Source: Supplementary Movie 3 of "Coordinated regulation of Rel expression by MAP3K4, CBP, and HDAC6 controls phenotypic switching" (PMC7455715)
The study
The authors use cultured mouse trophoblast stem (TS) cells to study how cells switch between epithelial and mesenchymal states. They compare wild-type TS cells with TS KI4 cells, which carry a point mutation that inactivates the kinase MAP3K4 and were already known to show an intermediate epithelial-mesenchymal state. They test the role of REL, an NF-κB family transcription factor.

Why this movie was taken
It is one of a set comparing cell behaviour in wild-type cells and in TS KI4 cells carrying a doxycycline-inducible human REL construct, without or with doxycycline. This one should be the plus-doxycycline condition (REL induced), judging from the caption number and file order; no label in the frames names the condition. Single panel, greyscale transmitted light (it looks like phase contrast), no fluorescent marker. 20X objective, stitched 3 x 3 fields, cells on plastic at 37 °C. Stated interval 5 min for 28 h; the printed clock runs from 0:00:00 to 27:39:12 over 297 frames, or about 5.6 min per frame. Scale bar 300 µm.

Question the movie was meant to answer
How do TS KI4 cells with REL induced behave over about a day, in movement, growth, shape and contact with neighbours?

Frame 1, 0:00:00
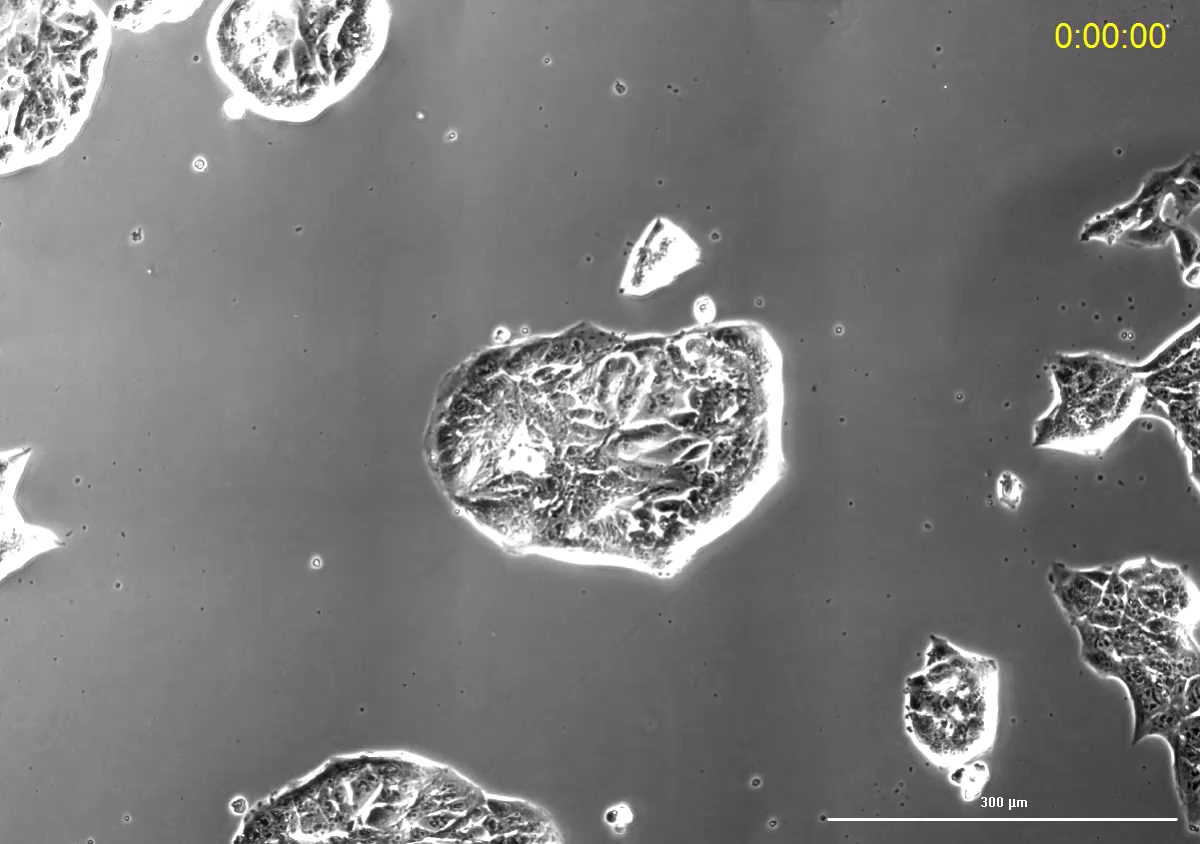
These are mouse trophoblast stem cells, the self-renewing precursors of the placenta. In their epithelial state they grow as cohesive sheets held by E-cadherin junctions and cortical actin, and they become motile and invasive as they loosen those junctions. Cells with kinase-inactive MAP3K4 are known to gain mesenchymal features and invasiveness (PMC11787431), so TS KI4 cells sit part-way towards mesenchyme. The experiment asks whether human REL, induced here by doxycycline according to the movie legend, shifts that balance, which should show in how firmly cells hold their neighbours and how far they travel.

At the start, the cells are strongly cohesive. Nearly all belong to multicellular islands with bare plastic between them. The central island, about 300 µm long, has a mostly smooth, continuous margin with few protrusions, and its bright phase halo suggests a thick edge, probably held under tension by contractile actin. A thinner, darker skirt at one end suggests local spreading. Packing is uneven, with spindle-shaped cells among compact ones. Islands on the right have concave edges drawn to points, as if pulled between adhesions, so epithelial character is not uniform. A few small, round bright bodies may be dying, dividing or loosely attached cells. How long REL has been induced is not shown, so this frame cannot reveal whether REL produced this compactness.

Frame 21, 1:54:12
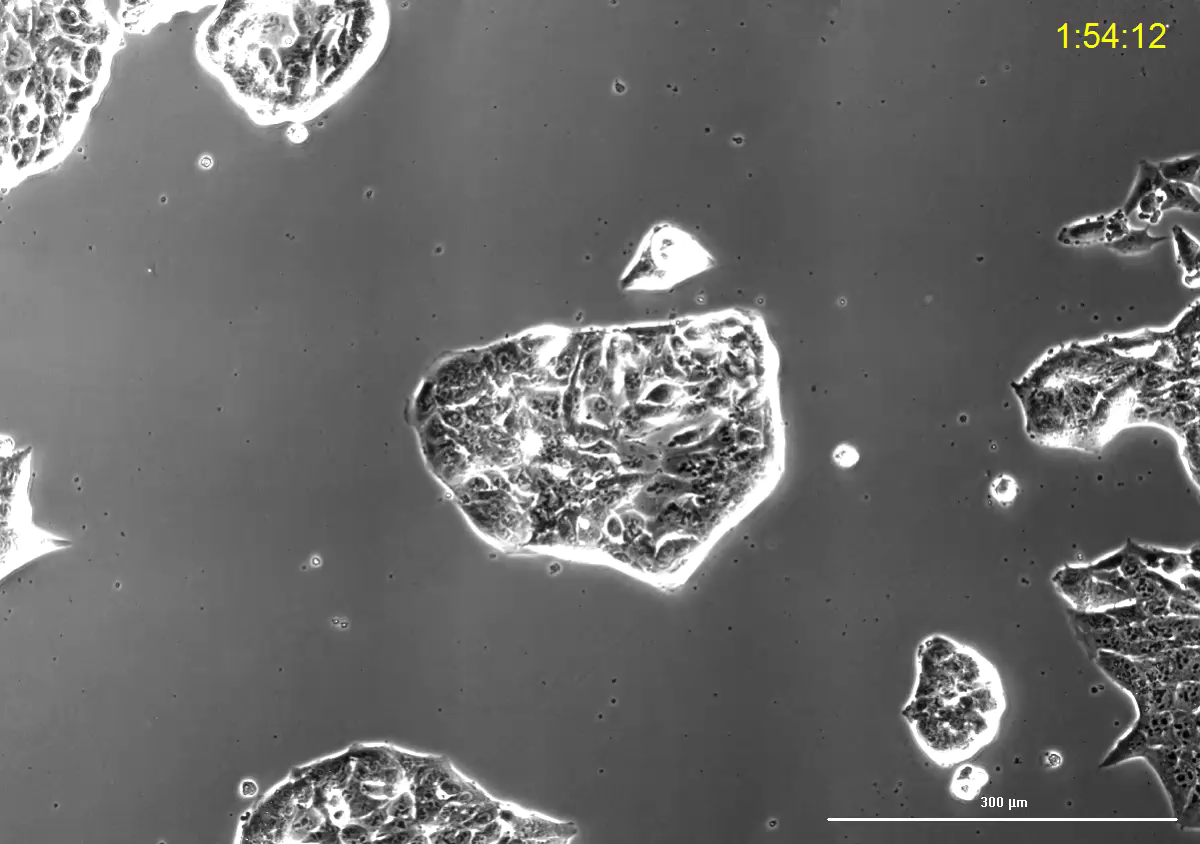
The islands remodel without coming apart, and the central one is already spreading: cells inside keep changing shape and neighbours while the colony's area grows about 7% in two hours. No cell is seen leaving the sheet to migrate. This implies junctions that can be remodelled without being lost. The thin skirt on its upper edge has drawn in to a straighter, brighter border, probably by actomyosin contraction, while the left end has moved outward by about 15 µm.

Several cells inside this island round up brightly from about 0:35 and nearly all have flattened by 1:37. One at the lower margin is single at 0:45 and two bodies at 0:51, which looks like division within the sheet; another nearby stays bright at 1:37.

The right-hand islands are more active: two push their leading ends about 20 µm into open plastic, and the lowest forms a sharp spike. The round body on the central island's margin slides along it, then comes free, so it was only loosely attached.

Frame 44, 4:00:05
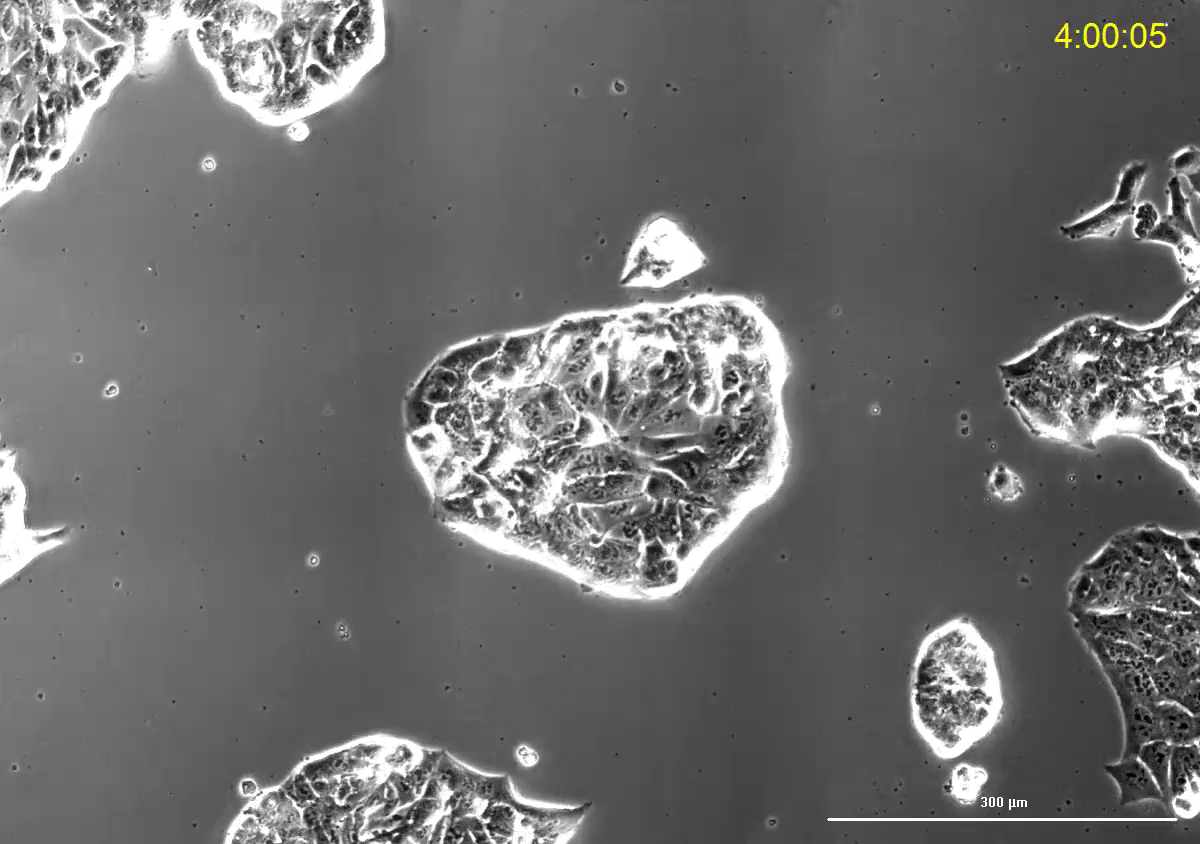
Cortical tension smooths the edges of several islands while the cells inside keep moving. The small island at lower right loses its concave side and becomes a smooth oval, and the large island beside it withdraws its sharp spike by about 3:00, leaving a smooth concave border with only a broad corner cell by 4:00. Strong cell-cell adhesion with actomyosin tension along the free edge probably drives this rounding. At upper left, two islands widen the bridge between them, so contact favours joining over repulsion.

In the central island, cells now radiate from a flat central area like a loose rosette, showing coordinated rearrangement. Its margin advances only about 5-10 µm, but all round, so its area still gains about a tenth: smoothing does not stop spreading. Single cells round up at scattered sites and then blend back in, which supports division over a colony-wide contraction. The exception is the thin strand at upper right, where an elongated cell loosens its contacts, so mesenchymal behaviour persists locally.

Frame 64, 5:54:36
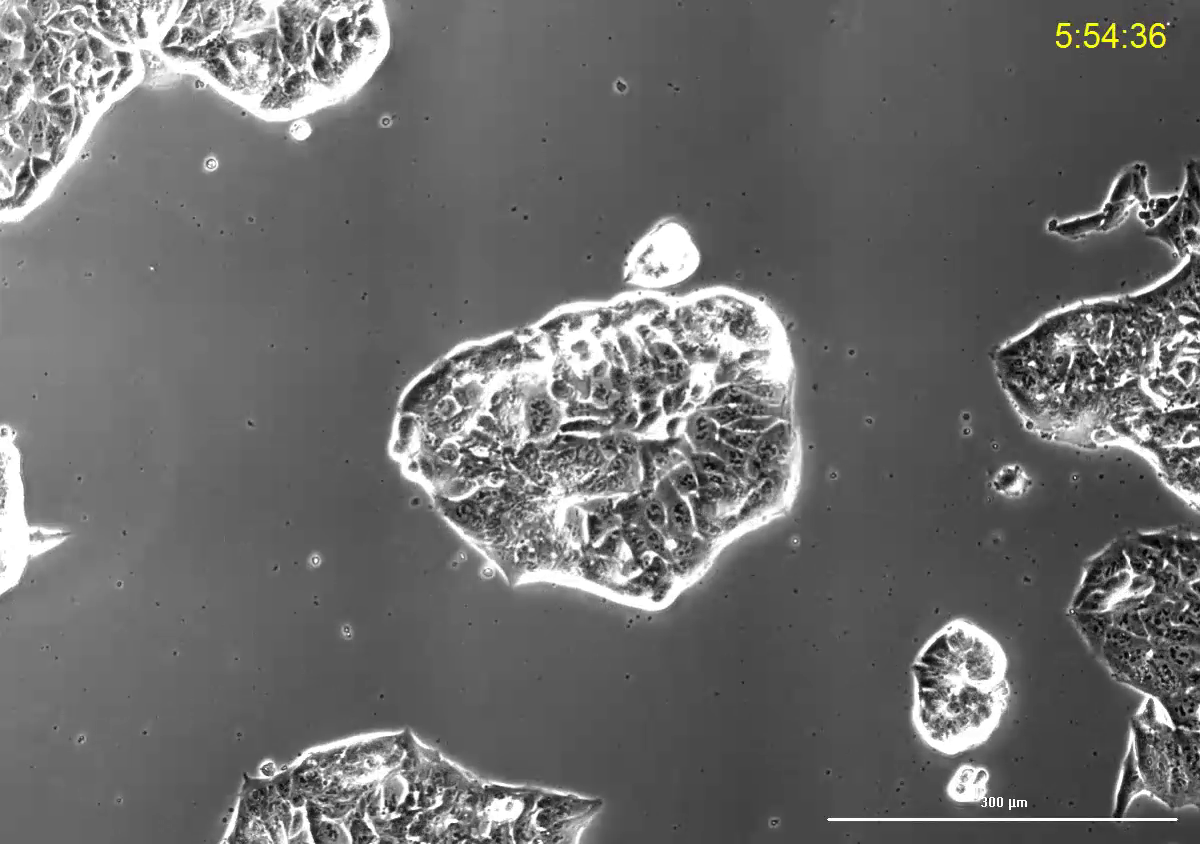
Cohesion holds, but the free edges now alternate between tension and local pulling. The central island's smooth lower border forms a small point near 5:14, and by 5:54 this is a sharp corner with a concave edge beside it. The bottom island also becomes more angular. Marginal cells probably grip the plastic there while actomyosin tension draws in the border between grips. The small lower-right oval gains a notch, and the large island beside it again has a drawn-out corner cell, partly cut off by a gap.

Inside the central island the rosette breaks up as cells elongate and align into new rows and fans, so neighbour exchange continues while the island spreads: each end moves out by 10-15 µm and the area grows by about 9%. One cell near the centre is round at 4:40 and 4:57 and has blended back by 5:14, suggesting division. The small cluster above rounds its pointed foot and almost meets the island. The upper-right strand thins and lengthens but stays attached.

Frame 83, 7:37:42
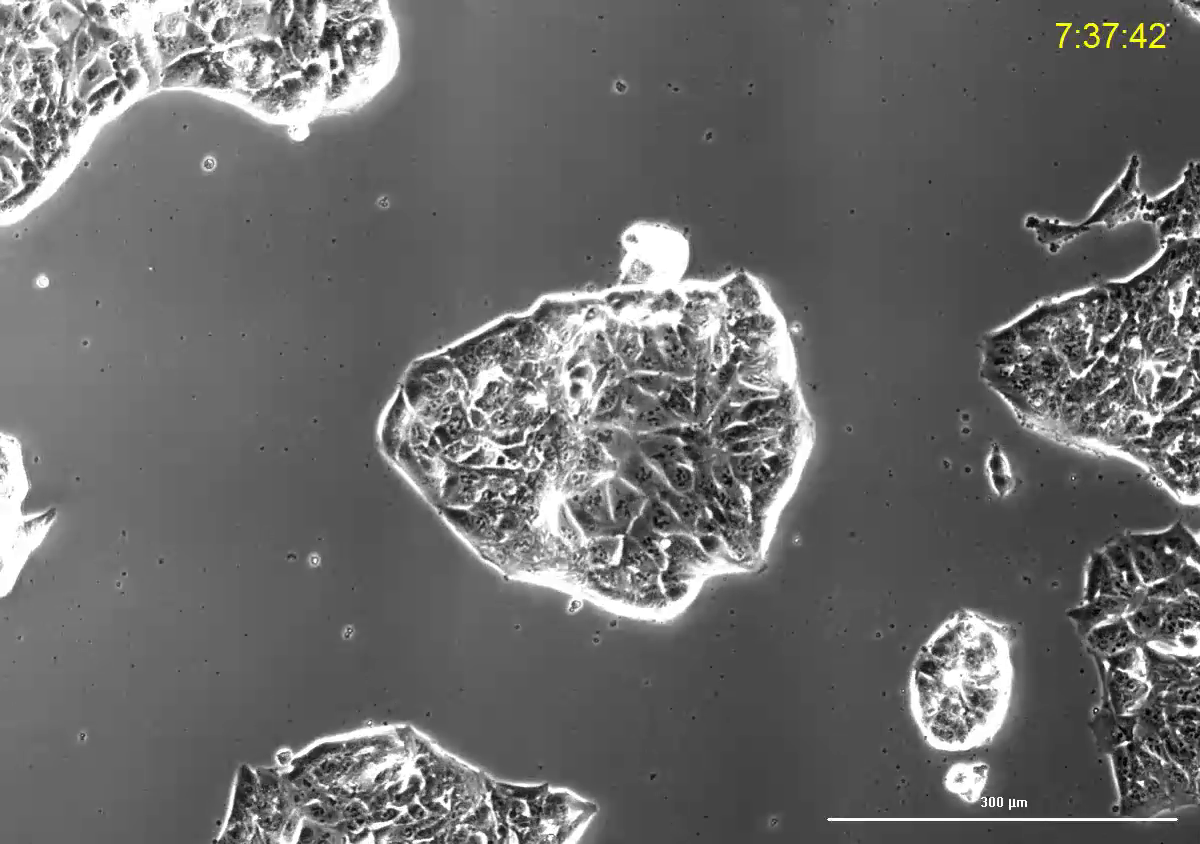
Islands now join when they touch: contact stabilises into adhesion instead of triggering repulsion. The small cluster above the central island meets its margin by about 6:46 and has a broad base on it by 7:03, though it stays thick and bright, so its cells have not yet spread into the sheet. At upper left, the cleft between the two islands fills into one smooth concave arc, probably as new junctions link a continuous contractile edge. The gap beside the lower-right corner cell also closes.

Inside the central island, a flatter area with radiating cells is re-established on the right, so the rosette's earlier break-up was temporary. In the same area a rounded cell becomes paired dark bodies with a bright cleft at about 6:38-6:54 and then flattens, so cells probably divide without leaving the sheet. The island's lower-left corner blunts while new ones form on the right, consistent with shifting grip sites under tension.

The isolated cell between the right-hand islands rounds by 6:46, pinches into two at about 7:15 and is still a joined, elongated pair at 7:37: cytokinesis seen almost to its end. The upper-right strand reaches about 20 µm farther while still attached.

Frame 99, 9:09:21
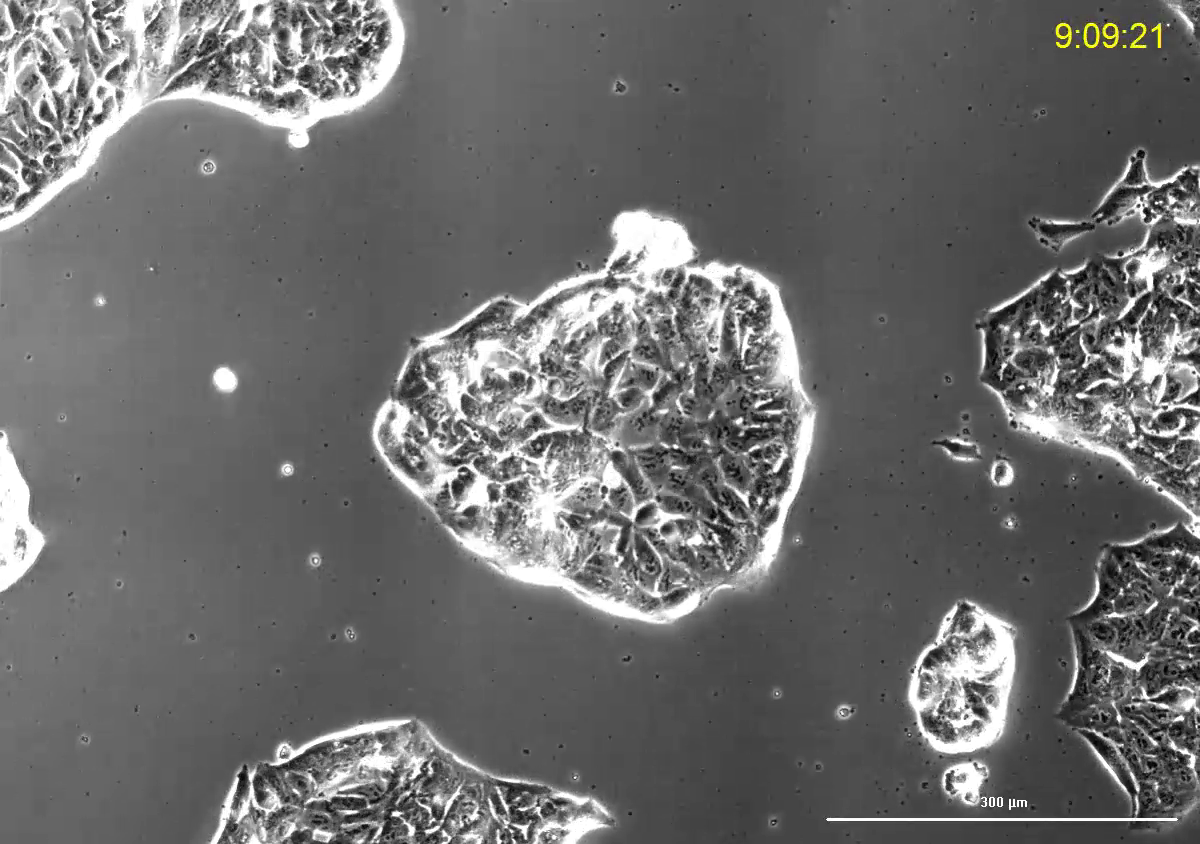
Division completes in the isolated cell between the right-hand islands: by 7:54 the joined pair has parted into two daughters about 40 µm apart. They do not re-form a tight pair. By 9:09 one is spindle-shaped and the other still rounded, so a lone cell can proliferate without rebuilding a junction.

The islands keep stronger cohesion. In the central one, a bright rounded cell sits in the lower-right notch from 7:49, becomes two-lobed by about 8:00 and flattens, probably a division; the notch then fills into a nearly smooth edge, probably as marginal cells advance and relink the contractile border. Inside, the broad right-hand fan gives way to a compact rosette lower down, formed by 8:40, so cells re-sort without leaving. The attached cluster remains thick and is still not absorbed.

The lower-right island shows several rounded cells around 8:06-8:23, probably a few mitoses; by 9:09 most are flat again. Its edge is scalloped into concave arcs between points, consistent with tension spanning separate grips. Spreading and retraction coexist: the bottom island's tip gains about 15 µm, while the left island's spike blunts.

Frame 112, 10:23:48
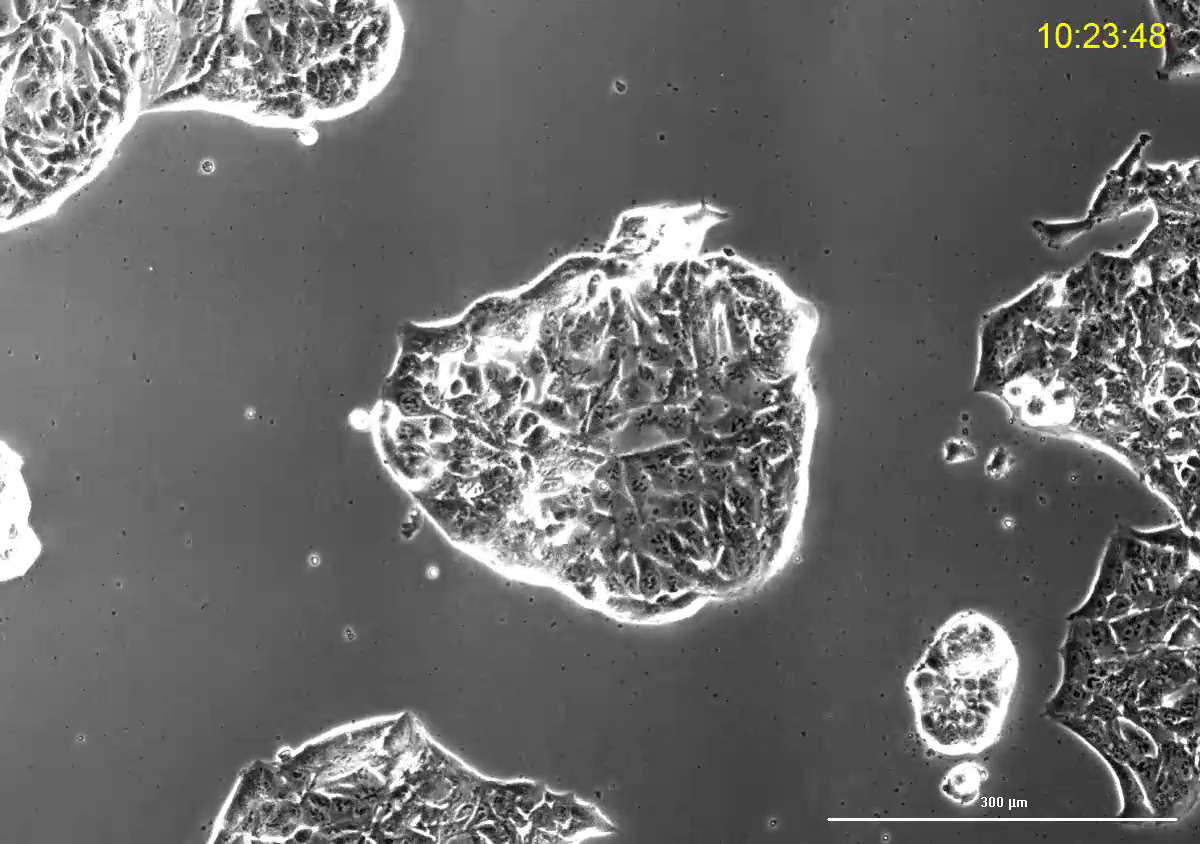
The attached cluster begins to spread, as adhesion to the plastic starts to balance its tendency to round up. By 9:32 it extends a point from its outer side, and by 10:23 it is flatter with a tapering protrusion, but it is still distinct from the central island. The island itself keeps spreading, and the two together cover about 11% more area than at 9:09.

Inside that island the compact rosette comes apart by 9:32. The cells there flatten around a broad central cell, making many nuclei visible and setting up rows toward the margin, probably because junctional tension keeps being redistributed. The upper-left corner sharpens as the border beside it bows inward, again suggesting anchored, tensed edges.

The two right-hand islands meet at about 9:37 and stay in contact, so joining spreads to larger sheets. The isolated daughters have both flattened but stay about 35 µm apart. A round body reaches the central island at roughly 200 µm/h, too fast for ordinary crawling, so it drifted there; it then stays at the margin from about 9:45, probably by adhering. On the right-hand island, a clump of round cells appears by 10:00 and persists, which could be neighbouring mitoses or local loosening.

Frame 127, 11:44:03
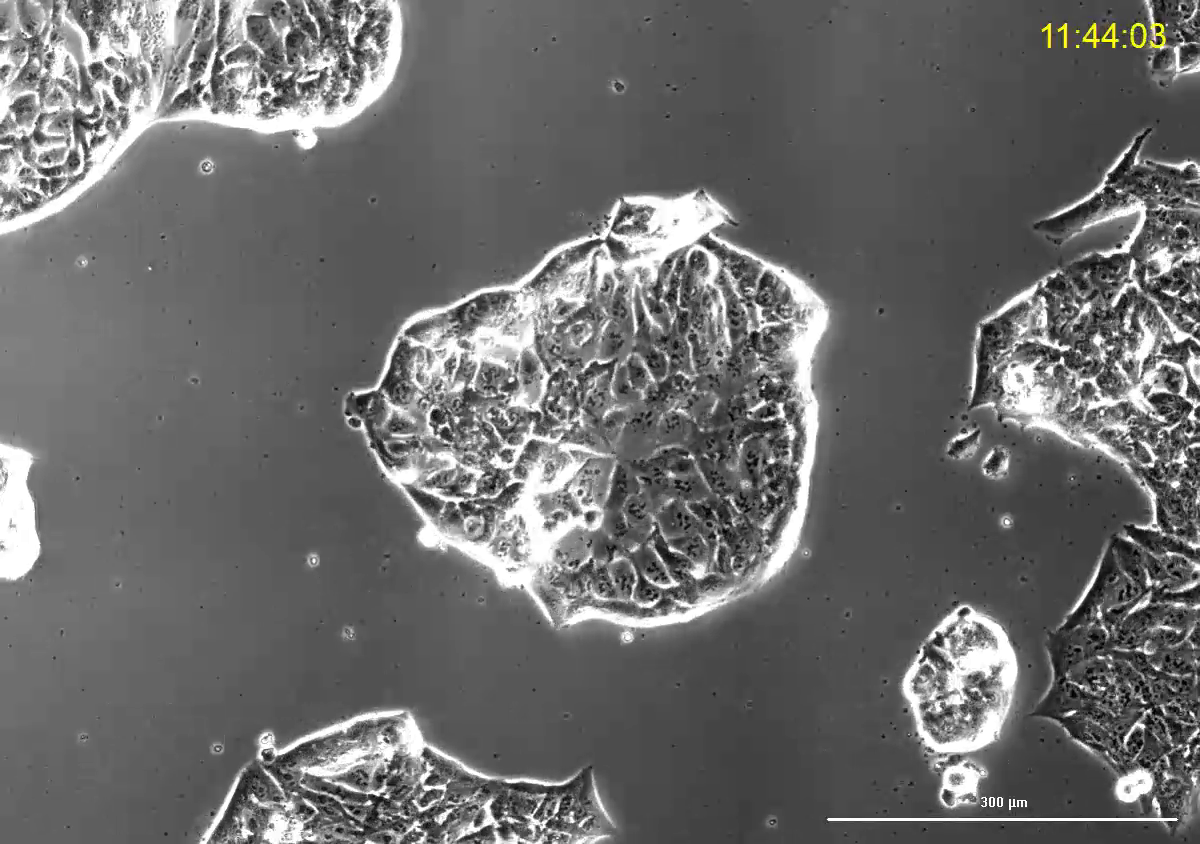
The islands take rounded cells back into the sheet instead of shedding them. The clump on the right-hand island merges and shrinks to a bright patch that still holds a couple of round bodies, with no cells seen leaving, which argues against lasting local loosening. On the island below, a marginal cell rounds by 10:46 and is two-lobed at 11:44, probably in cytokinesis while still attached.

At the central island's left tip, two round bodies are distinct by 10:41. One turns into a ragged dark body against the margin from 11:15, either starting to spread or dying, while the other slides about 100 µm along the edge, so the attachment I inferred was only partly stable.

Lower on that margin, a corner appears at 11:15 and sharpens beside a new notch, and the bottom island sprouts a similar point, consistent with new grips resisting edge tension. Inside, cells converge again on a flat centre, another transient rosette. The attached cluster flattens on one side and gains points but remains distinct.

